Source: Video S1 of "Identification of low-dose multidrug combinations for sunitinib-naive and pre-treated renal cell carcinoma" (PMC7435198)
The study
The authors search for low-dose four-drug combinations against human renal cell carcinoma lines, either never exposed to sunitinib or chronically treated with it, and test them in flat cultures and in 3D co-cultures of several cell types.

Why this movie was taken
It documents the 3D co-culture model in the first hours after seeding; the drug tests start on later days. The mix is A498-ST cells (A498 renal carcinoma cells chronically treated with 1 µM sunitinib), NHDFα human dermal fibroblasts and ECRF24 human endothelial cells, 1800, 900 and 300 cells by the methods (the legend says 70, 20 and 10%), with 2.5% Matrigel. Cells were spun down in a round-bottom, cell-repellent well. Single bright-field view; the three cell types are not distinguished (a companion movie, S2, is fluorescent). The printed clock runs from 0:00:00 to 15:30:00, about 30 min per frame, although the legend says 24 h were recorded. Scale bar 1000 µm.

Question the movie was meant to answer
How do the arrangement, shape and size of the mixed cell population change over time after seeding?

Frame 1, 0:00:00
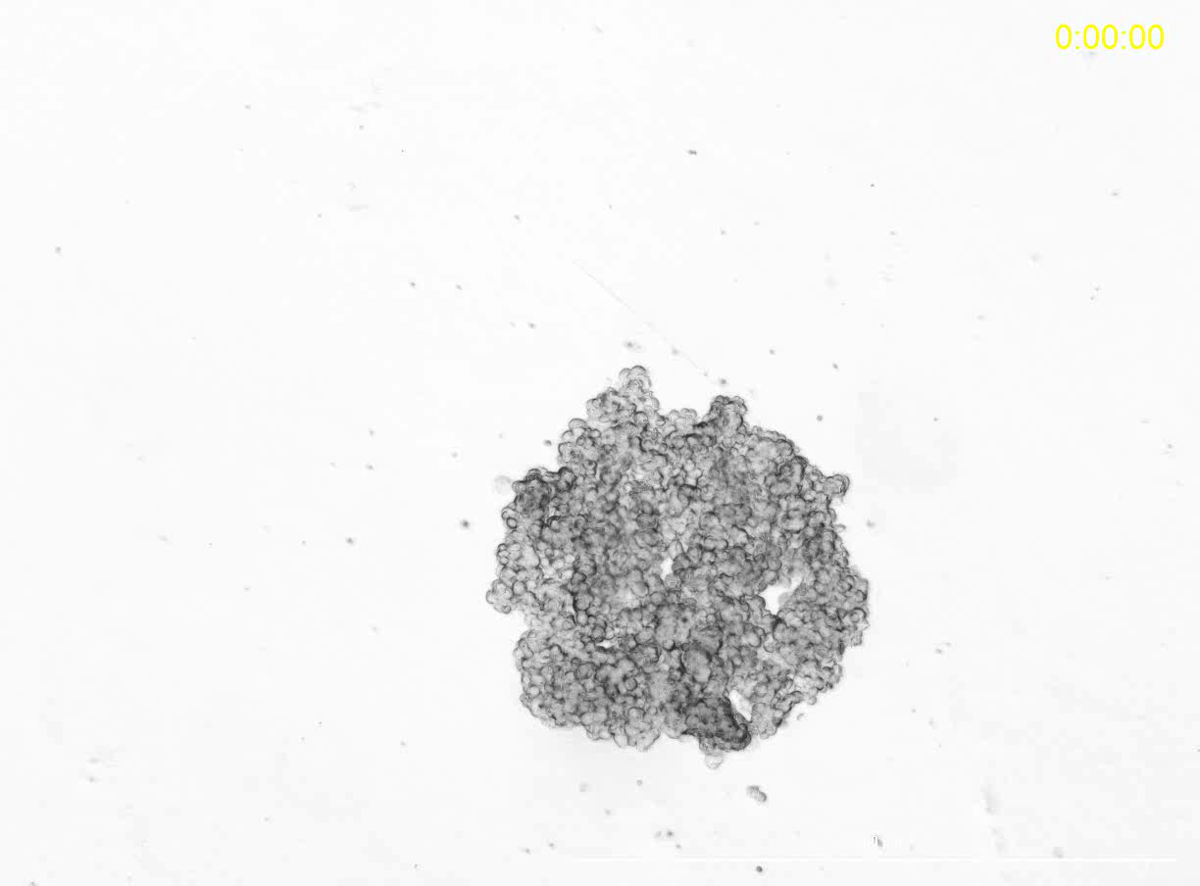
About 3000 cells of three kinds share this well: sunitinib-treated A498 carcinoma cells, dermal fibroblasts and endothelial cells. The cell-repellent surface denies their integrins a foothold, so the cells can hold on only to one another and to the little Matrigel supplied. In other, purely epithelial spheroid cultures, integrin signalling through FAK speeds the first hours of gathering, E-cadherin stabilises contacts more than it makes them, and intact actin is essential (PMC6361217). Fibroblasts could add much of the pull: tumour-derived ones have among the highest surface tensions measured in spheroids (PMC13684131). The movie asks whether, and how fast, this mixture compacts before any drug is added.

At the first time point the cells are gathered but not yet a tissue. Centrifugation and the curved well bottom have probably done most of the gathering, since very few cells lie outside the cluster. Nearly every cell is still round and individually outlined, as expected soon after detachment, with little sign of spreading or flattened junctions. The cluster is roughly 0.6 mm across, and light passes through most of it, so it is probably a disc only a few cells thick. Cell-free gaps and a lobed, knobbly rim show that no tension yet smooths its border. A few denser patches, notably at the lower edge, could be piled-up cells or early local clumping. Bright field cannot tell which cell type lies where, but the companion fluorescent recording follows this same cluster and shows all three types scattered through it.

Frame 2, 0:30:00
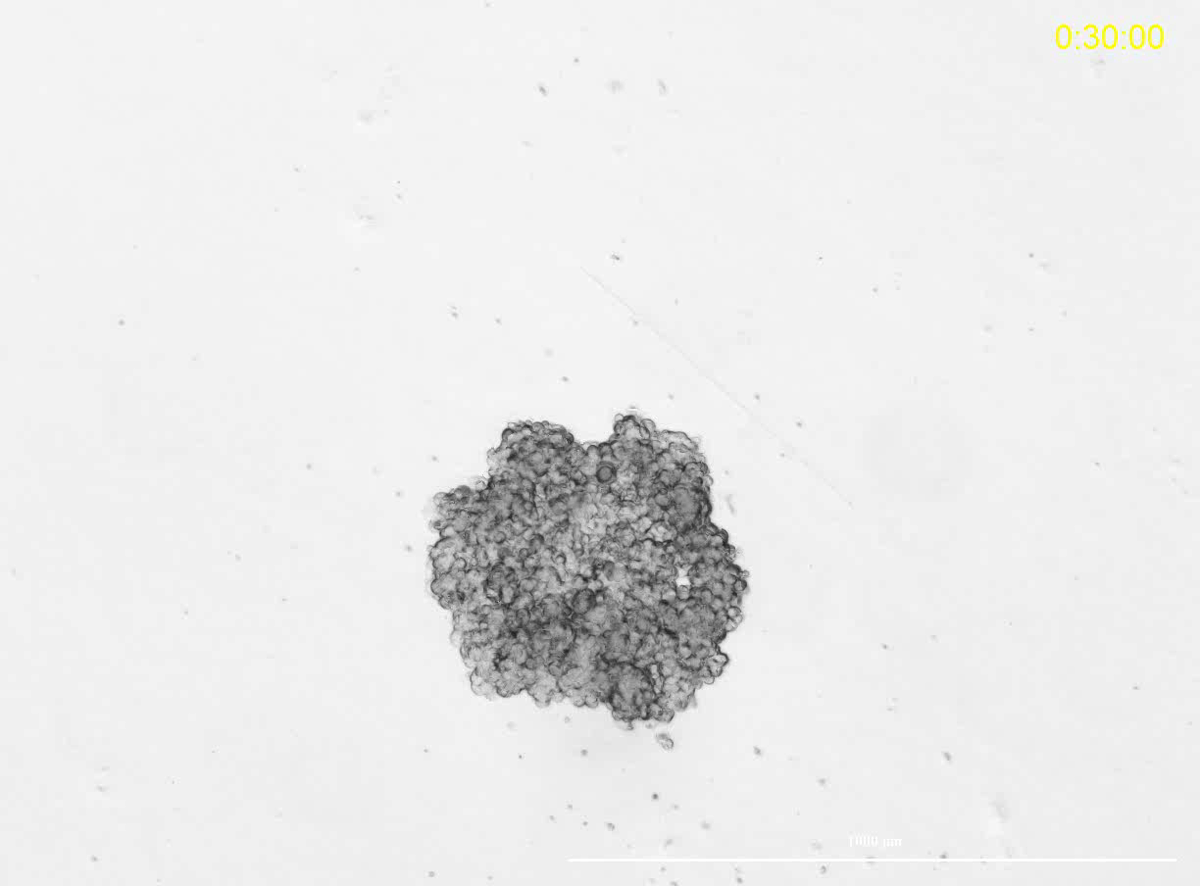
The cells are already pulling together into a smaller, tighter sheet. In half an hour the cluster narrows from about 0.63 to 0.52 mm, losing roughly 30% of its projected area with no visible shedding of cells. The same cells must therefore be packing closer or piling deeper, which fits the darker interior and edge. The large gap shrinks to a pinhole and the others have nearly closed, so cells are being drawn together across the whole cluster.

This is probably too fast to depend on much new protein. Adhesion receptors already on the surface, and Matrigel bridging neighbours, could transmit actomyosin pull, though settling toward the curved well bottom may contribute. Most cells remain round and distinct, and deep notches still separate the lobes, so junctions are probably immature and surface tension weak. The cluster also shifted about 0.15 mm across the well largely as one piece, showing that it coheres without firm anchorage to the plastic.

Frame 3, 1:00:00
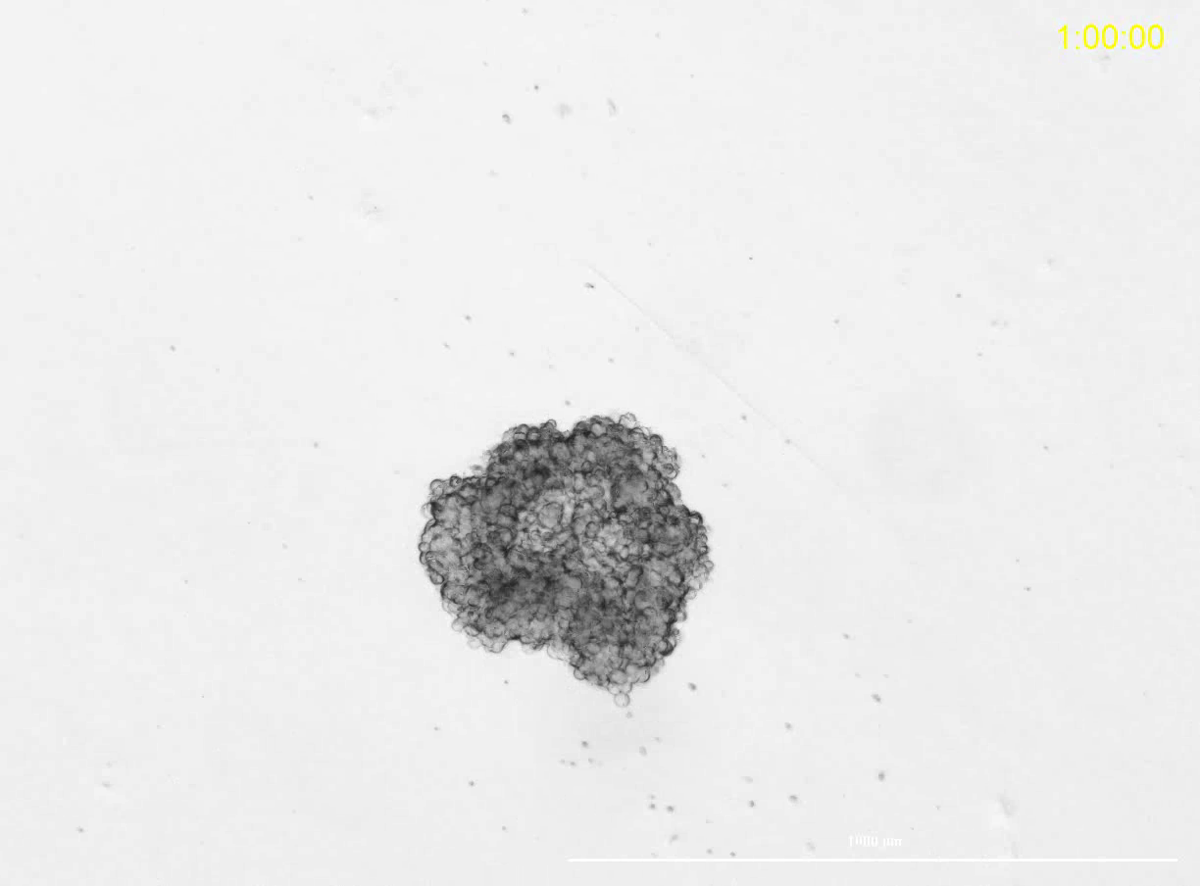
Contraction continues, but more slowly and unevenly. The cluster narrows from about 0.52 to 0.48 mm and loses roughly a fifth of its projected area, against about 30% in the first half hour. The last pinhole has closed, so the easy gain from filling open space is probably spent. Further shrinkage must come from cells packing tighter or climbing over one another, and the darker band around a paler, probably thinner centre fits cells piling into a thicker ring.

The notch between the two upper lobes has become shallower while a new indentation opens on the lower side, leaving one lobe jutting out. Such lopsided remodelling suggests that local groups of cells pull with different strength; uniform surface tension, or settling into a smooth bowl, should instead round the outline. Rim cells still bulge as separate spheres, so their contacts have not yet flattened into a smooth, continuous edge. The companion fluorescent recording of this cluster supports an uneven mix: fibroblasts are concentrated in a few patches, the largest just inside the new indentation. Extra pull from that patch could draw the edge in, although nothing here measures force.

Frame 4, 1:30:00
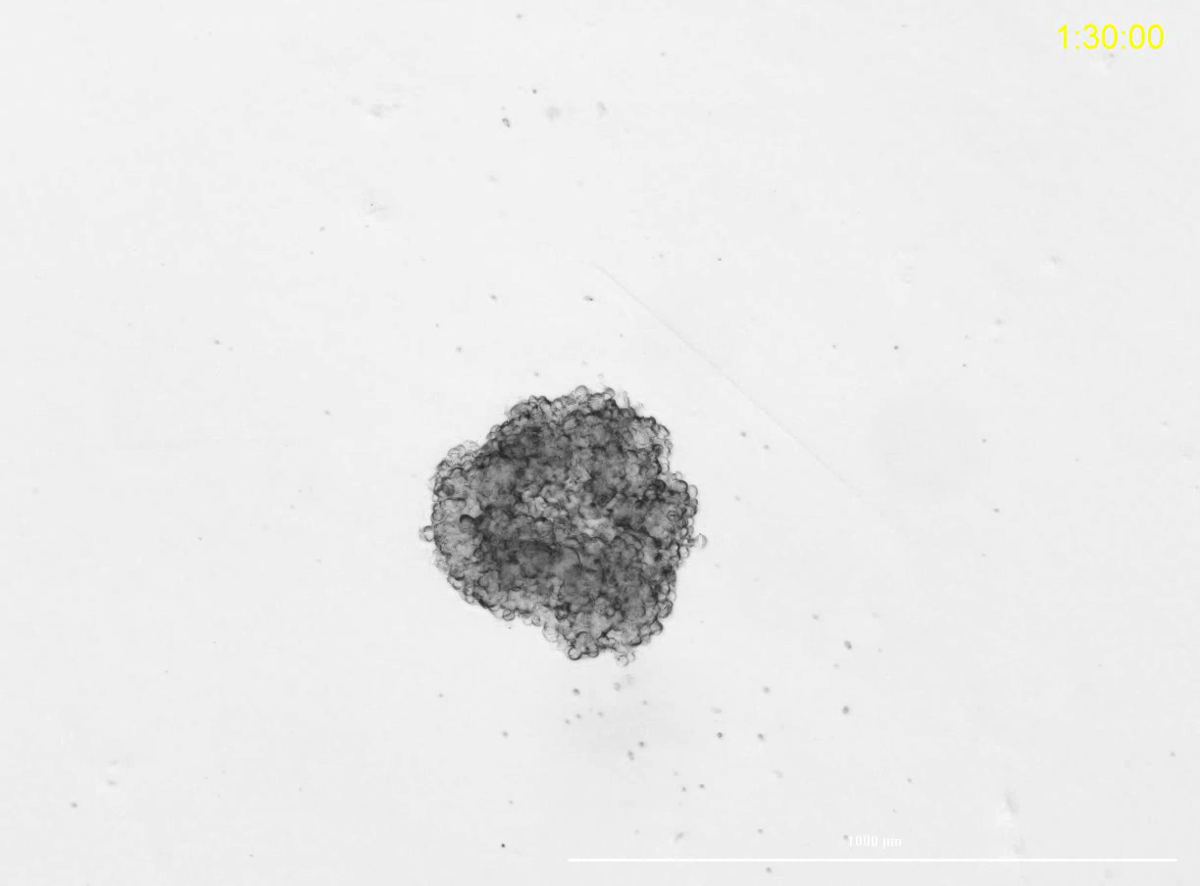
The aggregate is starting to behave more like one cohesive body, tightening and rounding up together. It narrows from about 0.48 to 0.44 mm and loses only about a tenth of its projected area, so compaction is still slowing. The notch between the upper lobes has largely filled, and the lower indentation is shallower, leaving its neighbouring lobe less prominent. This weakens the earlier emphasis on separate local pulls: tension shared across the aggregate, or further settling in the curved well, could now be evening out the outline. One notch persists on the right flank, so rounding is incomplete.

The pale centre shrinks to irregular patches as the interior darkens, which fits cells moving into or over the thin middle and building depth. Cell outlines there are harder to separate, either because contacts are broadening or because layers overlap. Rim cells remain round, with a few protruding singly, so adhesion has probably not yet overcome their cortical tension enough to flatten them into a smooth surface.

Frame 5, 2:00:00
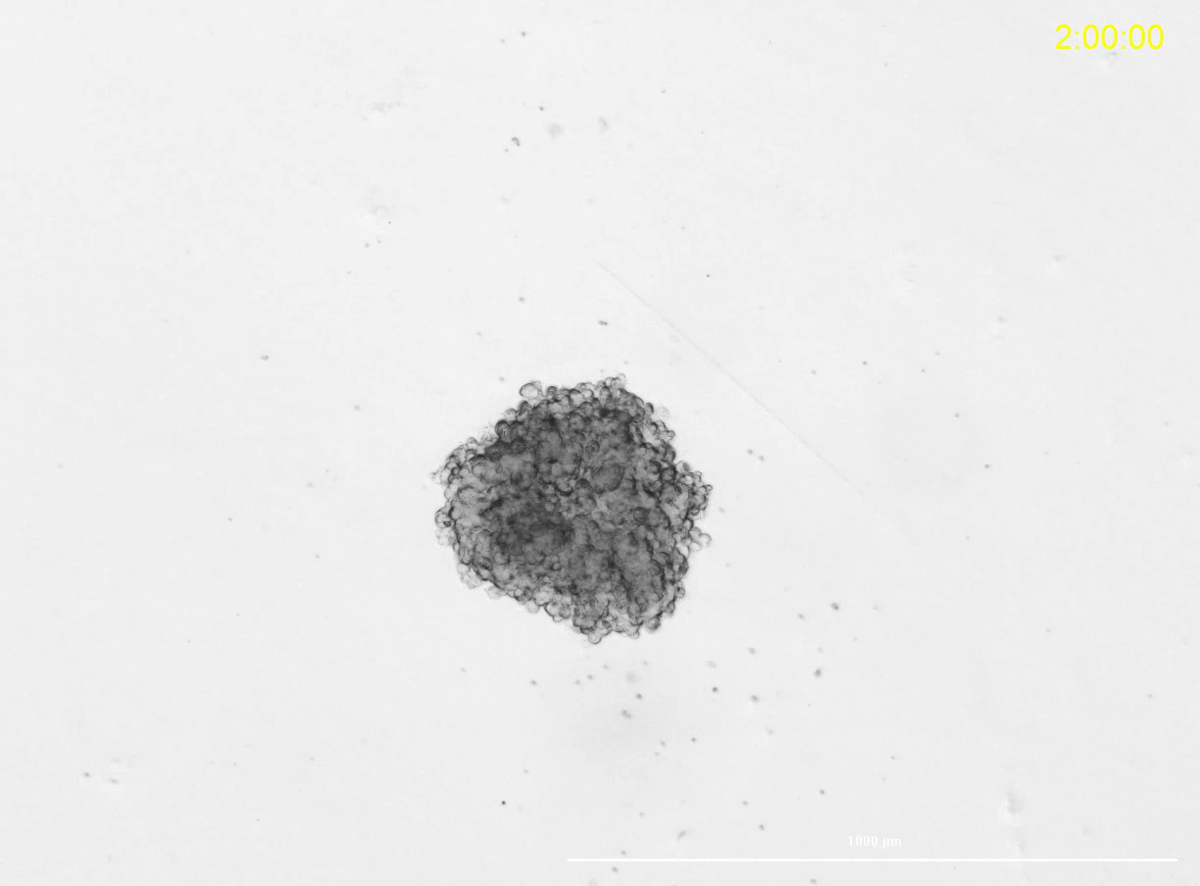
The aggregate is now rounding and thickening more than shrinking. Its projected area falls by only about 5%, close to what can be measured, and its width hardly changes at about 0.45 mm. The lower lobe draws in, turning the indentation beside it into a nearly straight flank, and the right-hand notch becomes shallower. Pulling in projections while overall size holds fits tension shared across the cell mass, although settling in the curved well could still help.

The pale patches at the centre have mostly filled in, leaving a more evenly dark interior with one denser area off-centre. Cells have probably moved into or over the thin middle, making the disc deeper. Around this core, a paler fringe of round cells stands out, some protruding singly. These cells have fewer neighbours and may be held more weakly than those inside, so the core seems to be consolidating before its surface. Whether one cell type favours the fringe cannot be told here.

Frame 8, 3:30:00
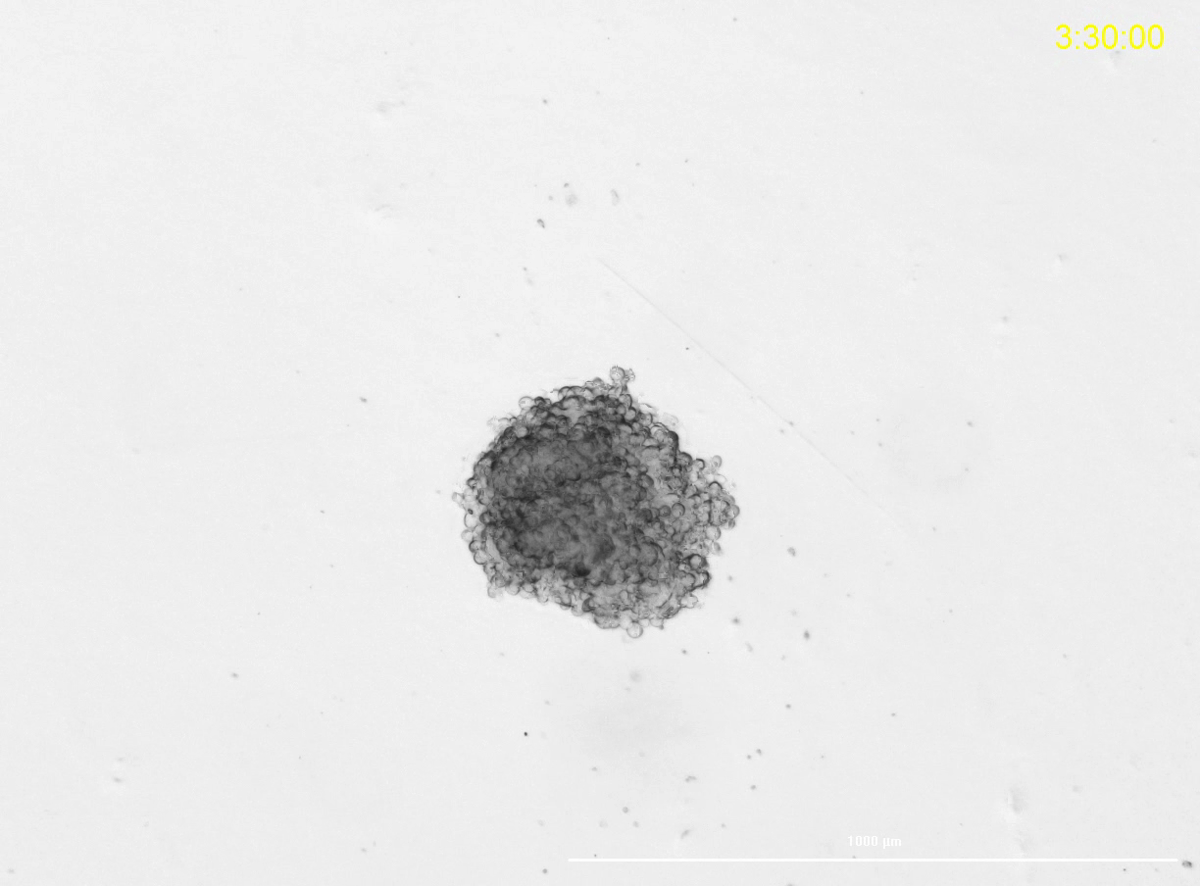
The cell mass now looks divided into a dense core and a looser cover, while its overall width stays near 0.45 mm. At 2:00 the dark interior filled most of the aggregate. It has since become a more compact, sharply bounded mass lying toward the left flank, with a broad, paler border of round, individually outlined cells on the right. Cells may be gaining contacts and piling up inside while weakly attached neighbours stay behind, a change the outer outline would not report.

The core is mainly a matter of thickness, not a map of cell type. In the companion fluorescent recording of this aggregate, the dark area follows the strongest carcinoma signal closely but matches the fibroblast patches only loosely. Those patches do lie increasingly inside the mass, so sorting by adhesion or contractility may have begun, but it does not explain the dark outline. Tilting of the disc in the curved well could also contribute.

Rounding has not progressed steadily, as the earlier note implied: the right flank smoothed briefly, then bulged again above a renewed notch, and a small cell group now projects at the top. Surface tension is evidently still too weak to hold the fringe flat.

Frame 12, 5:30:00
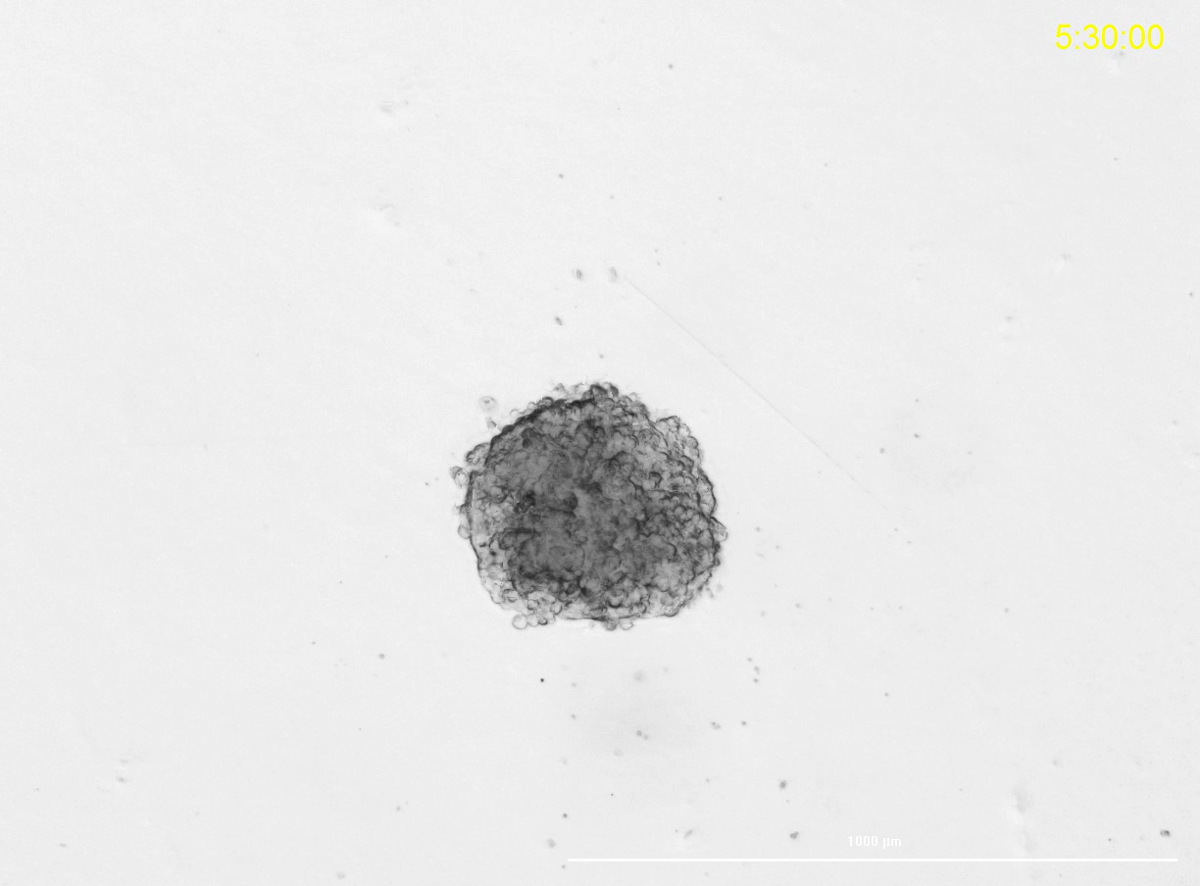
The aggregate is gaining a real surface: rim cells are joining into a smooth, continuous edge, the first clear sign that adhesion and shared cortical tension are beginning to overcome their tendency to stay round. Early on, the right-hand bulge and its notch are drawn in, along with the small projection at the top. Later, long stretches of both flanks sharpen into an almost unbroken contour. Cadherin junctions linked to actomyosin probably broaden these contacts, a step that plausibly takes hours, though no junction is visible here. A few round cells still sit outside the contour, and one lies apart at the upper left, so incorporation is incomplete.

The surface forms without further compaction. Width eases only slightly, to about 0.44 mm, and projected area does not fall; if anything it is about 3% larger than at 3:30. Sealing an edge therefore seems to be a separate job from packing the cells.

The dark interior briefly shows a cleft on the left, then extends rightward and becomes more central, so its lopsidedness was temporary and probably reflected uneven thickness. Cell types are nevertheless beginning to separate: in the companion fluorescent recording of this aggregate, the fibroblasts lie mostly in two interior patches and few remain near the rim.

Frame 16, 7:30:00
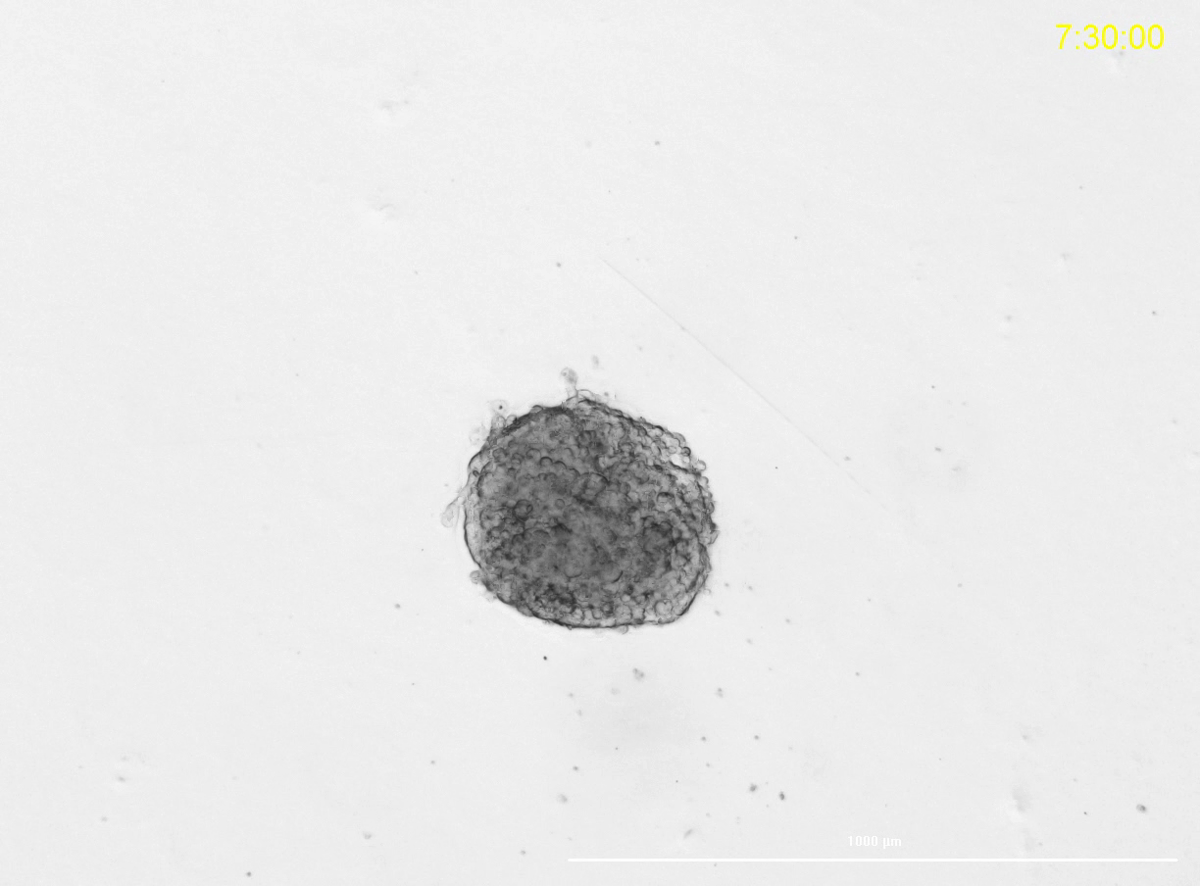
The aggregate is extending its smooth surface around the rim, one sector at a time. The round cells along the lower edge are taken in first, and by the end the left and lower flanks form a nearly unbroken, taut contour. The upper-right flank lags: a small clump bulges out again early in the interval, then is mostly drawn back, leaving a knobbly border. This uneven progress fits local cell contacts maturing and then joining into a tension-bearing surface, probably through cadherin-linked actomyosin; settling alone would not readily explain it.

Compaction remains nearly paused: width narrows from about 0.44 to 0.42 mm as the fringe is taken in, but projected area falls by only 1 to 3%. The interior is more evenly dark, so bright field no longer shows a bounded core. The companion fluorescent recording nevertheless shows fibroblasts still gathering inward, leaving a border made mainly of carcinoma and endothelial cells. The even darkness is therefore not evidence of even mixing.

A few pale bodies remain outside, and on the left one lengthens into a tail with a rounded tip. In the fluorescent recording this tail carries faint carcinoma label alone, so it probably belongs to an A498-ST cell. It could be a protrusion or a bleb from a damaged cell; neither recording decides.

